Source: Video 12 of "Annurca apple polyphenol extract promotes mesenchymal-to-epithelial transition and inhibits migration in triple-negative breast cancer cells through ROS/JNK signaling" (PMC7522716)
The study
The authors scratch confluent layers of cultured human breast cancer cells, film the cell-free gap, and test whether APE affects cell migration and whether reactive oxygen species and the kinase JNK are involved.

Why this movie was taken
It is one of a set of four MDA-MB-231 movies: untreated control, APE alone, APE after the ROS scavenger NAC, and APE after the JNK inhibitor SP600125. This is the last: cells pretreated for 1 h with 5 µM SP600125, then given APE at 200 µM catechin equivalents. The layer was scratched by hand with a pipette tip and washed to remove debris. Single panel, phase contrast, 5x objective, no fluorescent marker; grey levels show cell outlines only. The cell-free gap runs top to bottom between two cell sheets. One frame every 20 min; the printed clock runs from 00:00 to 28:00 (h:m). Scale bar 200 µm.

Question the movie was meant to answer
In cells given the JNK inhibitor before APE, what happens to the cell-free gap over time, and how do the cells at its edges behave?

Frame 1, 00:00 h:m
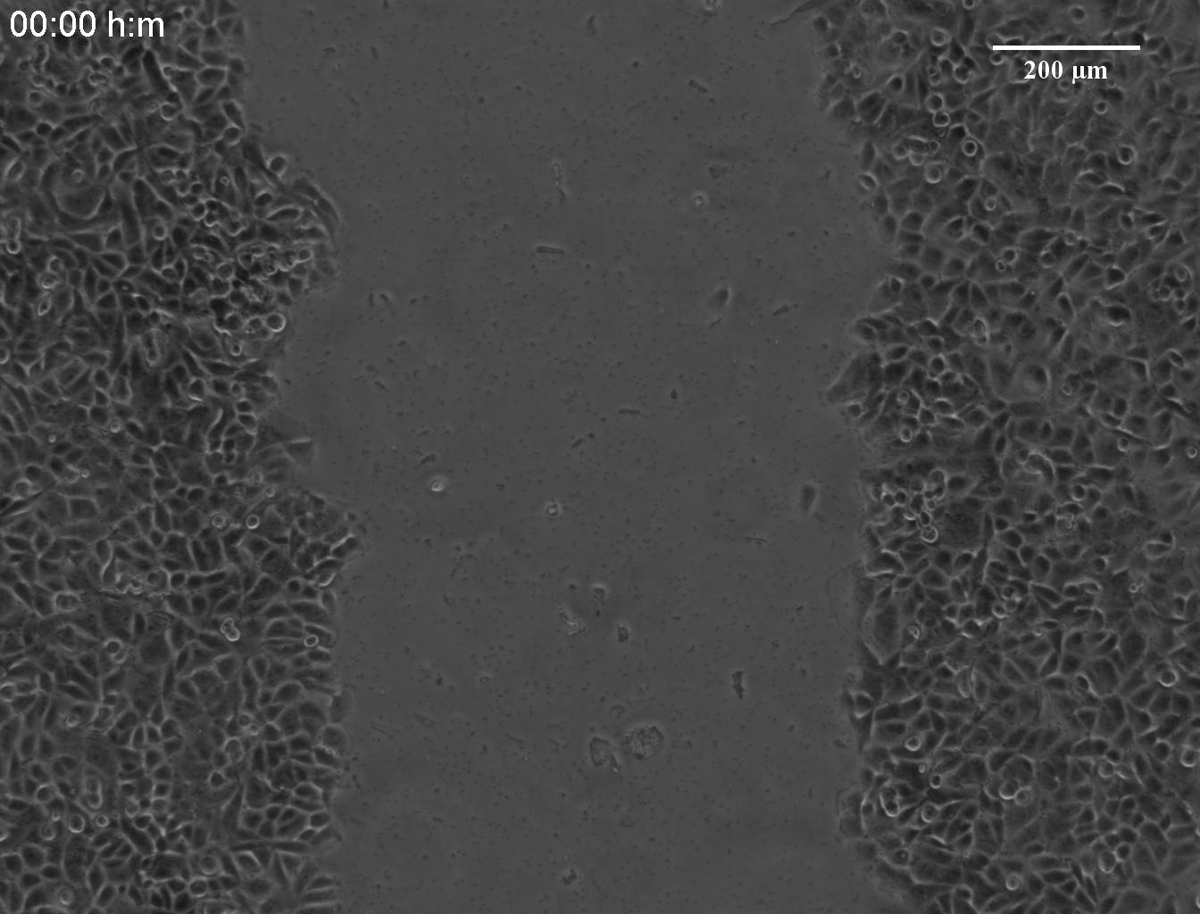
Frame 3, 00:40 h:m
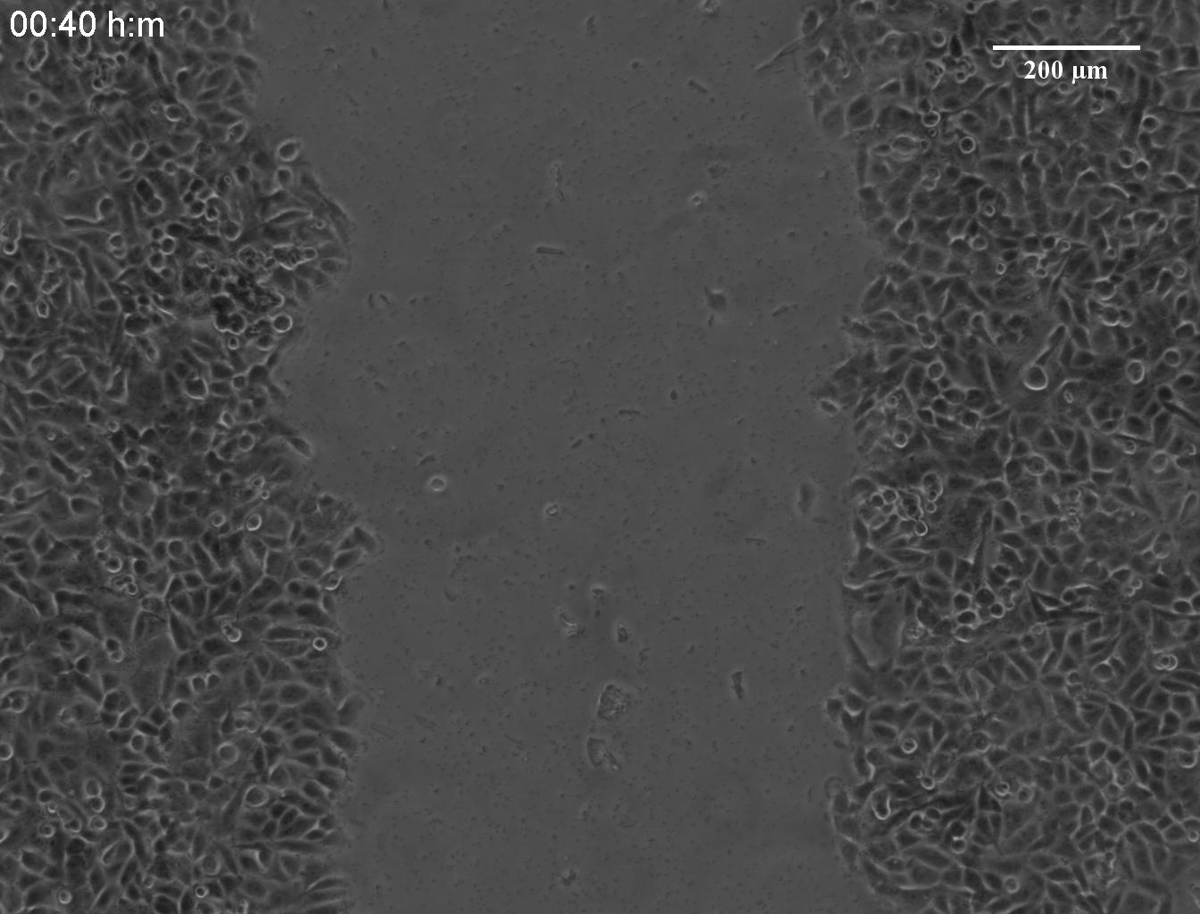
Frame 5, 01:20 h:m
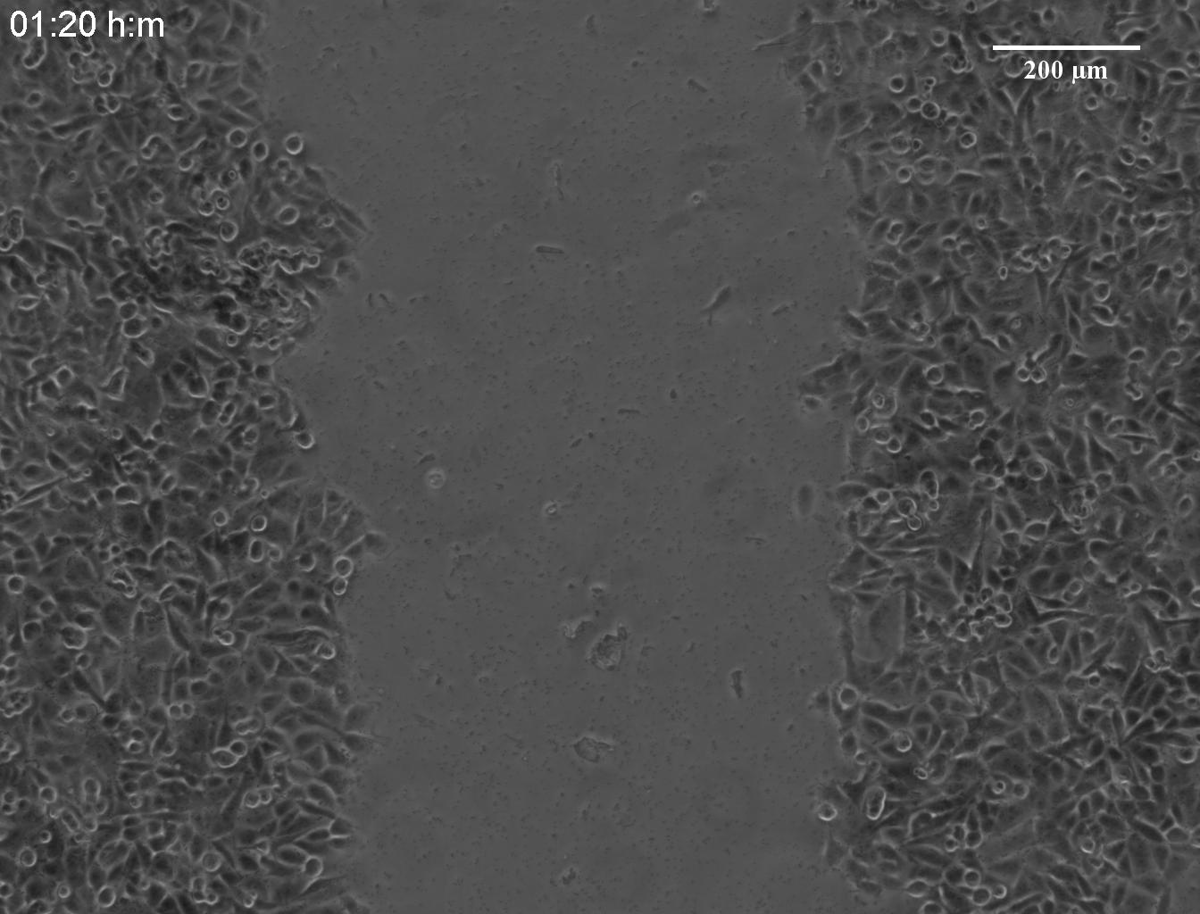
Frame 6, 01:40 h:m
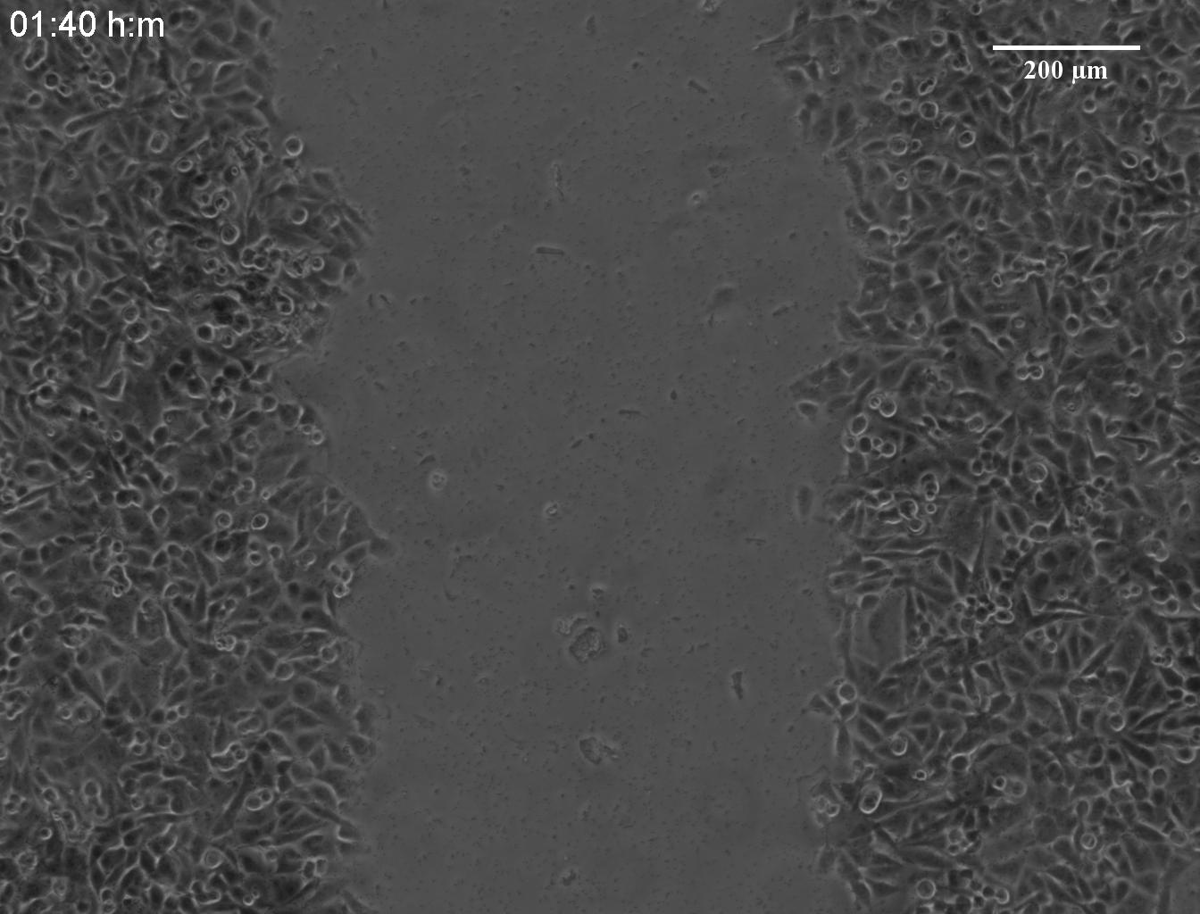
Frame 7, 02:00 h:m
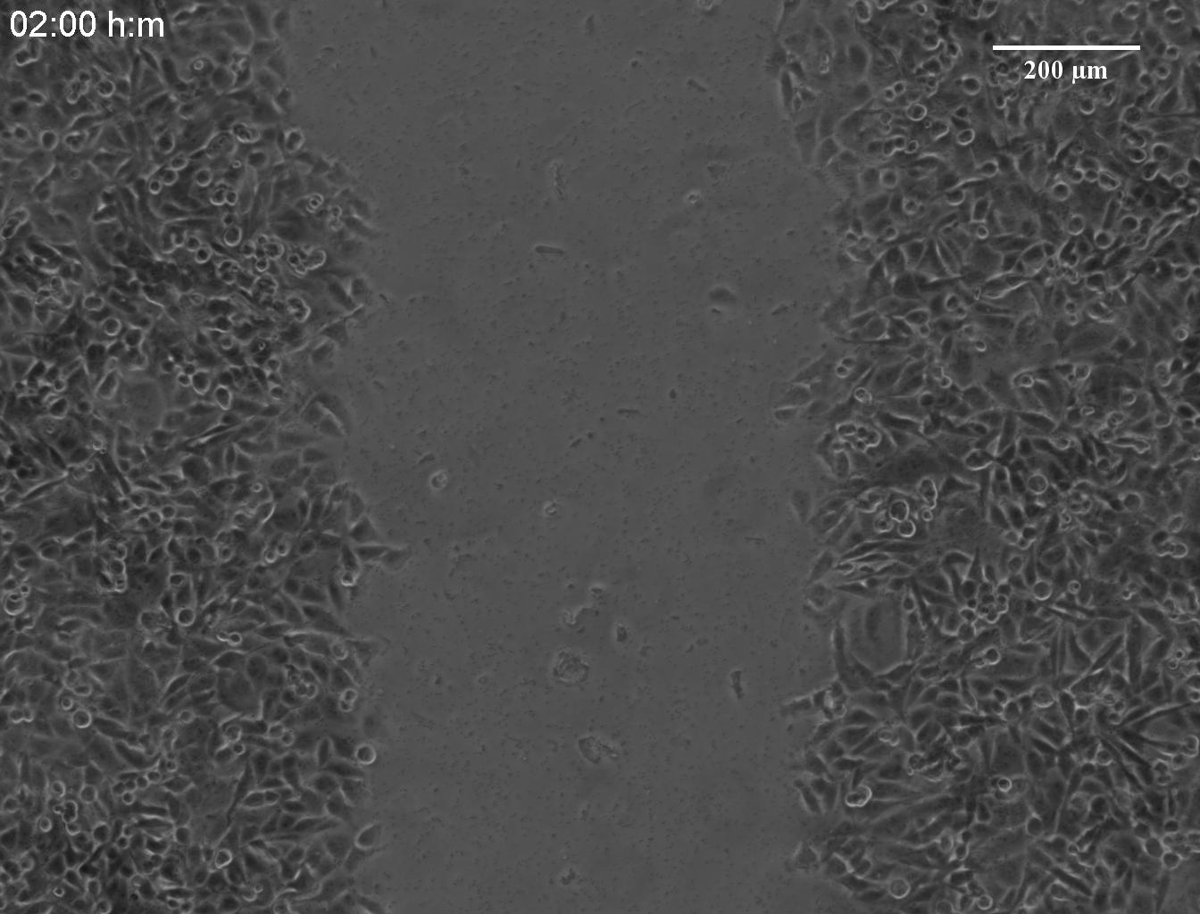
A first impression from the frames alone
Cells cover a nearly fixed distance whatever the starting gap width. Here the sheets close about 540 µm (median about 720 to 180 µm). The earlier notes give about 520–550 µm for all three APE-treated movies, although APE alone began near 1,000 µm. The untreated gap began near 560 µm and closed fully by about 25 h, so the distance its cells covered is also similar. Much of the difference in percent closure may therefore come from scratch width. Inference: each sheet may have a limited reserve of outward spreading, set by initial crowding, division and early motility, and then run down. A real drug effect on late speed is still possible, because the untreated cells ran out of gap and could not show a plateau. One field per condition makes this a hypothesis.

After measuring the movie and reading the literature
Equal gap closure at 28 hours looks coincidental
In four films of scratched breast cancer cell layers the gap narrowed by almost the same distance (about 540 µm) in 28 hours although the scratches differed in width, but the time courses differed and the untreated wound ran out of gap, so the match is probably a coincidence of when it was measured rather than a fixed travel distance; it does show how much percent closure depends on scratch width.

Two tests this claim needs could not be made: replicate wounds of one treatment, and untreated cells facing a wide gap. The 100 and 300 µM movies would have helped but could not be opened, so Fig. 1b stills stand in for them.

The first reader's arithmetic holds. In 4 of 4 distinct MDA-MB-231 movies on one scale, the gap narrowed by 535 (SP600125 plus APE), 539 (APE), 545 (NAC plus APE) and 543 µm (control) in 28 h, from widths of 722, 985, 725 and 567 µm. Only three are uncensored, because the control was almost shut. S1 and S3 are copies of S9 and S10, not replicates.

A fixed travel distance is not the best reading. At 12 h the four had closed 397, 355, 323 and 274 µm; they converge only after about 20 h. From 12 to 20 h the control closed at 19.7-23.1 µm/h and the three treated fields at 7.8-14.0, at all five thresholds. In Fig. 1b the 100 µM wound, roughly 800 µm wide, nearly shuts, and the 300 µM wound closes roughly 375 µm (by eye, error 60-90 µm). Travel thus differs between doses; whether it is fixed within one dose is untested.

Some measurements point the other way. Treated sheets led the control through 12 h in 3 of 3 fields. The control started less dense (9.8 against 11.2-11.8 dark bodies per 10^4 µm2, a crude count), so crowding remains a possible cause of the run-down. At 16-20 h the control and NAC intervals overlap slightly.

The methodological half is sound for these four fields: nearly the same travel gives A/A0 of 0.45, 0.26, 0.25 and 0.04 because the scratches differ. The paper plots only A/A0 and its slope, though its supplement relates slope to front speed through the starting width. This does not overturn its result, which rests on several fields with unlisted widths and a dose series; the supplied treated movies are less closed than those means.

That width alters closure rate is published (PMC10514857), and so is density lowering front speed (PMC5990758). What is left is one more instance, plus an unproved question: do NAC and SP600125 restore late front speed? Fixed-width inserts at matched density would answer it.

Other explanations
1. Limited reserve of spreading set by crowding. For: 3 of 3 treated fields run down; they start denser than the control, and density lowers front speed in MDCK sheets (PMC5990758); treated fields lead early, as release from crowding would give. Against: 12 h distances run from 274 to 397 µm, the control does not run down by 20 h, and 2 of 2 other doses differ in distance. About 0.15 for a width-independent distance within a treatment; run-down itself is seen, its cause untested.
2. Width explains the whole published effect. For: equal distances in 4 of 4 fields. Against: multi-field means with P values and a dose series (Figs 1c, 3b), and lower 12-20 h rates in 3 of 3 treated fields. Widths per field are not given, so not excluded; about 0.1.
3. APE slows sustained closure and neither inhibitor restores it in these fields. For: 12-20 h rates. Against: mean curves in Fig. 3b show near-complete rescue; treated fields are faster than control early; S11 is close to control at 16-20 h; density differs; one field each. About 0.2, compatible with the best explanation.
4. Scale or segmentation artefact. Same bar in 4 of 4 movies; thresholds move totals by under 60 µm. Under 0.05.

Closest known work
Nearest: PMC10514857 (passages opened). Scratch width is a major factor in closure rate: 1104 µm scratches closed in 36 h, 795 µm in 24 h, which is about the same absolute speed (31 and 33 µm/h, my division). Same confound; differs in using keratinocytes with no drug. What is left as new is only its instance in this APE data set.
PMC6934480 (passages opened): fibroblast wounds of three widths; area healed per time rose with width while percent healed was width-independent at one shear stress. Opposite outcome, under flow.
PMC4208362 (passages opened): uses net leading-edge displacement and asks how far it can reveal motility and division. No width comparison in the passages read.
PMC5990758 (passages opened): MDCK front velocity falls with density and division leads to jamming. Same idea as the reserve; no fixed distance.
PMC7386569 and PMC6736874: search openings only.

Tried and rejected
Two segmentation scripts returned no output and were replaced. S1 and S3 rejected as replicates: same files as S9 and S10. Control 0-4 h rate rejected (segmentation spike at 2 h). The 16-20 h comparison was demoted in favour of 12-20 h because the control value depends on threshold. Local width test: no consistent relation. Opening S4 refused.
A calculation from v = alpha x b0/2 with mean alpha and single-field widths gives about 13.0 (control), 12.1 (APE), 13.1 (NAC+APE) and 17.3 (SP+APE) µm/h per edge; not used as evidence because it mixes group means with single fields.

